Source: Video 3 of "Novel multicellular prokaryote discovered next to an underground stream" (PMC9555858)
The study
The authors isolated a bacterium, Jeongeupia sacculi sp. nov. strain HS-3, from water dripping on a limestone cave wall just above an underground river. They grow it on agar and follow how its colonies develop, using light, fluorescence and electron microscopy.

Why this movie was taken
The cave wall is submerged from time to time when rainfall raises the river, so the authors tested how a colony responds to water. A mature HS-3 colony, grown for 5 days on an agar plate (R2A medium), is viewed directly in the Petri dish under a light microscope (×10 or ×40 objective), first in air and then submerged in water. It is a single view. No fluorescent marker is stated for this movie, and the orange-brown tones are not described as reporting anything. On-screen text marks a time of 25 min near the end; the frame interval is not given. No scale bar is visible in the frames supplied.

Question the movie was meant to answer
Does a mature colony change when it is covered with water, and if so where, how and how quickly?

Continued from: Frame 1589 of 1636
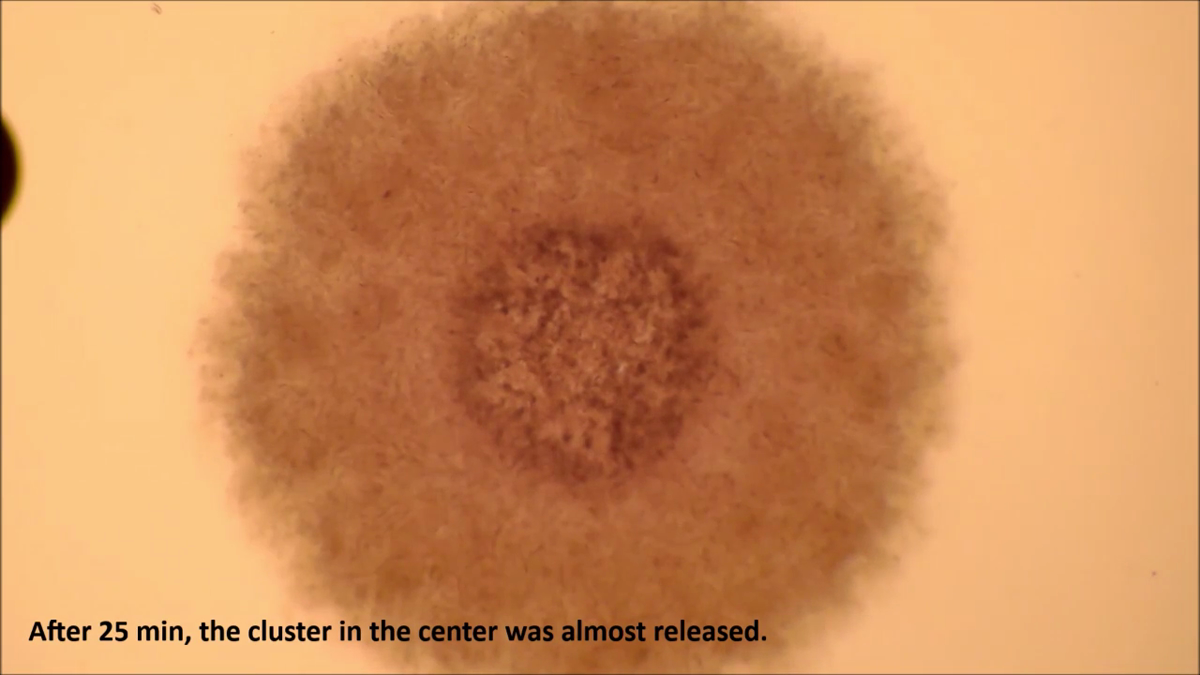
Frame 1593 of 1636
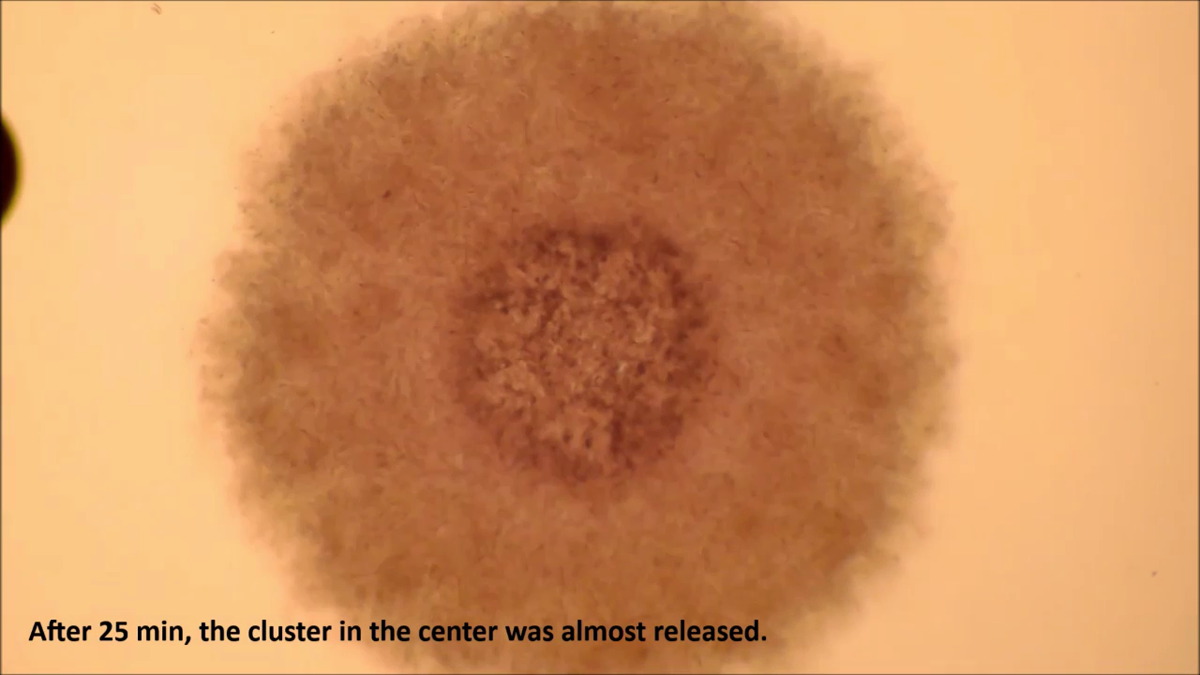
The colony does not visibly change over what is probably only a couple of seconds of real time. The emptied core keeps its rugged bed and dark border remnants, no strand leaves it, and the peripheral layer holds each small projection of its margin, with nothing shed onto the agar beside it. The core's clumps look marginally softer, but the bare agar also brightens slightly, so this is more likely light or compression than cells washing away.

The quiet fits a centre that has lost most of its releasable cells, probably coccobacilli, leaving material that is better anchored by filaments or matrix. So short a calm cannot prove that release has ended, because the core paused earlier and then resumed. The stronger evidence for exhaustion remains the lost opacity of the core.

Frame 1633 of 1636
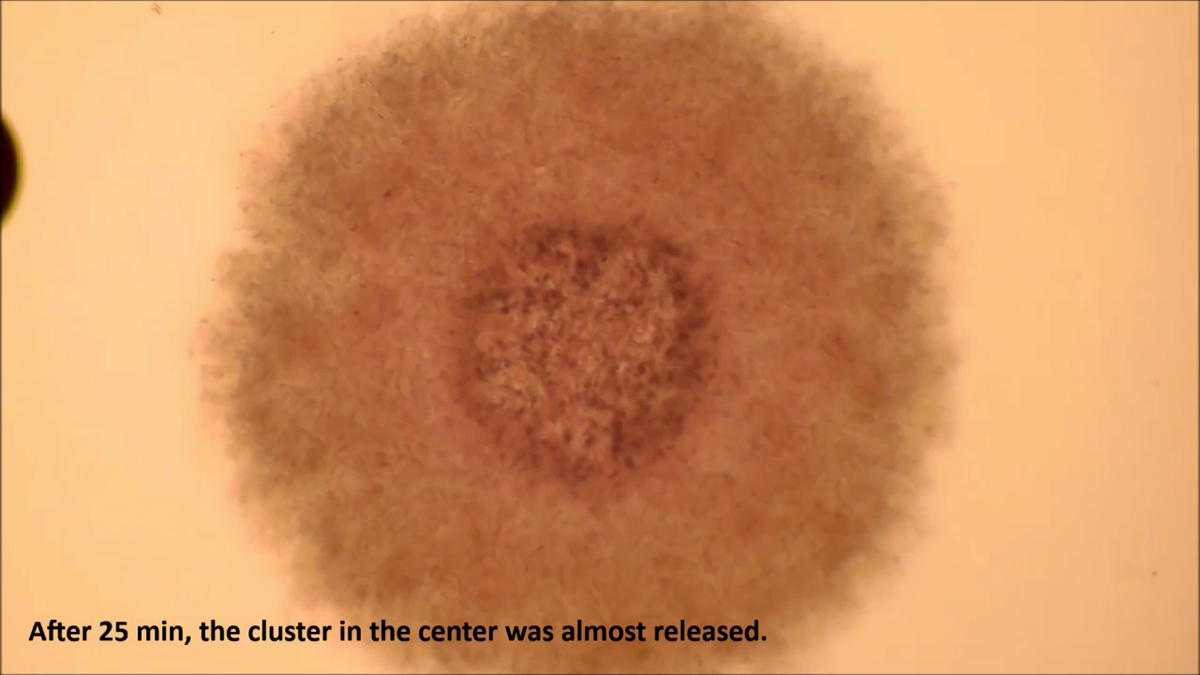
The emptied centre is still clearing slowly, although it no longer sends out a visible stream. The middle of the core pales by a few percent relative to the surrounding layer, while its darker border does not. The mottling becomes finer, but its pattern changes no more than that of the peripheral layer, so the clumps are probably not rearranging much. Residual coccobacilli and matrix may be detaching in amounts too small to form a strand, though a change this small could also reflect light.

The core's border keeps its dark remnants and the margin, now somewhat ragged, holds its position. About 25 min after flooding, the colony has therefore lost most of its central cluster but kept its periphery, which could disperse some cells while leaving an attached, probably filamentous community behind. Whether that remnant regrows is not shown.

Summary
The mature HS-3 colony behaves as two compartments: a coherent outer layer, probably filamentous, and a dense central cluster, probably coccobacilli in matrix, that water can disperse. In air (frames 1 to about 61) the colony was static, with a folded rim and a diffuse dark core. A meniscus crossed it between frames 61 and 70. At once the whole colony began to lose transparency, fastest at the core, whose width at half contrast grew about 80% by frame 1342, although the texture around it did not move outward. The first strand left the core at about frame 352. A single stream then persisted to frame 1342, uneven in density. A weak current turned it almost a full circle round the core, with two short reversals. After a title card (frames 1345–1432), the footage labelled 25 min shows a rugged, paler bed with dark remnants, which cleared slightly further by frame 1633. The periphery stayed in place but its fringe became ragged. Release within minutes is too fast for new growth and implies that cells made beforehand were let go.

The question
Yes: the flooded colony changes, chiefly at its centre. If the file plays at 25–30 frames per second, the 16× label puts the first stream about 2.5–3 min after flooding and the last continuous frame at about 11–14 min; most of the cluster is gone by the 25 min label. The final emptying falls in the gap. Where and roughly how quickly are answered well, how only partly. Cells are unresolved, so their coccobacillus identity rests on the caption and on a commentary describing ejection from a central pore [PMC9553208]; the stream's rotation about one source fits that, but no pore is seen. In the companion movie of another colony, followed for 33 h on agar, the central mass grows and does not empty. That supports water as the trigger, but it is not a matched control and does not separate water from flow.

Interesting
1. The core's half-contrast width grows about 40% between frames 181 and 1313, before it empties. This does not follow focus, and nearby texture shows no outward shift, so simple sideways swelling is unlikely. Cells may loosen, rise or spread between filament layers as water enters. In *Vibrio cholerae*, matrix draws in water and swells colonies [PMC5569112]; whether HS-3 does this is unknown. Confidence in the widening is high, in the cause low. Confocal depth stacks, and flooding with solutions of different osmotic strength, would test this.

2. Release is uneven. A dense head leaves at about frame 487 and crosses the colony, which looks like a true pulse, whereas the dark tips near frames 700 and 980 are where a slackening current let the stream fold and pile up. Confidence is moderate. Side-view imaging under controlled flow, with sampling and matrix staining of the effluent, would separate supply from transport.

3. The outer layer is not inert. Its light falls from about 74% to 53% of bare agar between frames 70 and 1342, and its smooth lobes at frame 181 end as a pale, ragged fringe, the half-contrast margin having retreated by about 5% of the radius. Edge filaments may be loosening slowly. Confidence is high for the dimming and moderate for the fraying, since focus and contrast affect the edge. Refocused time-lapse at the rim, with labelled cells and regrowth after draining, would show whether the periphery truly persists and can refill the centre.

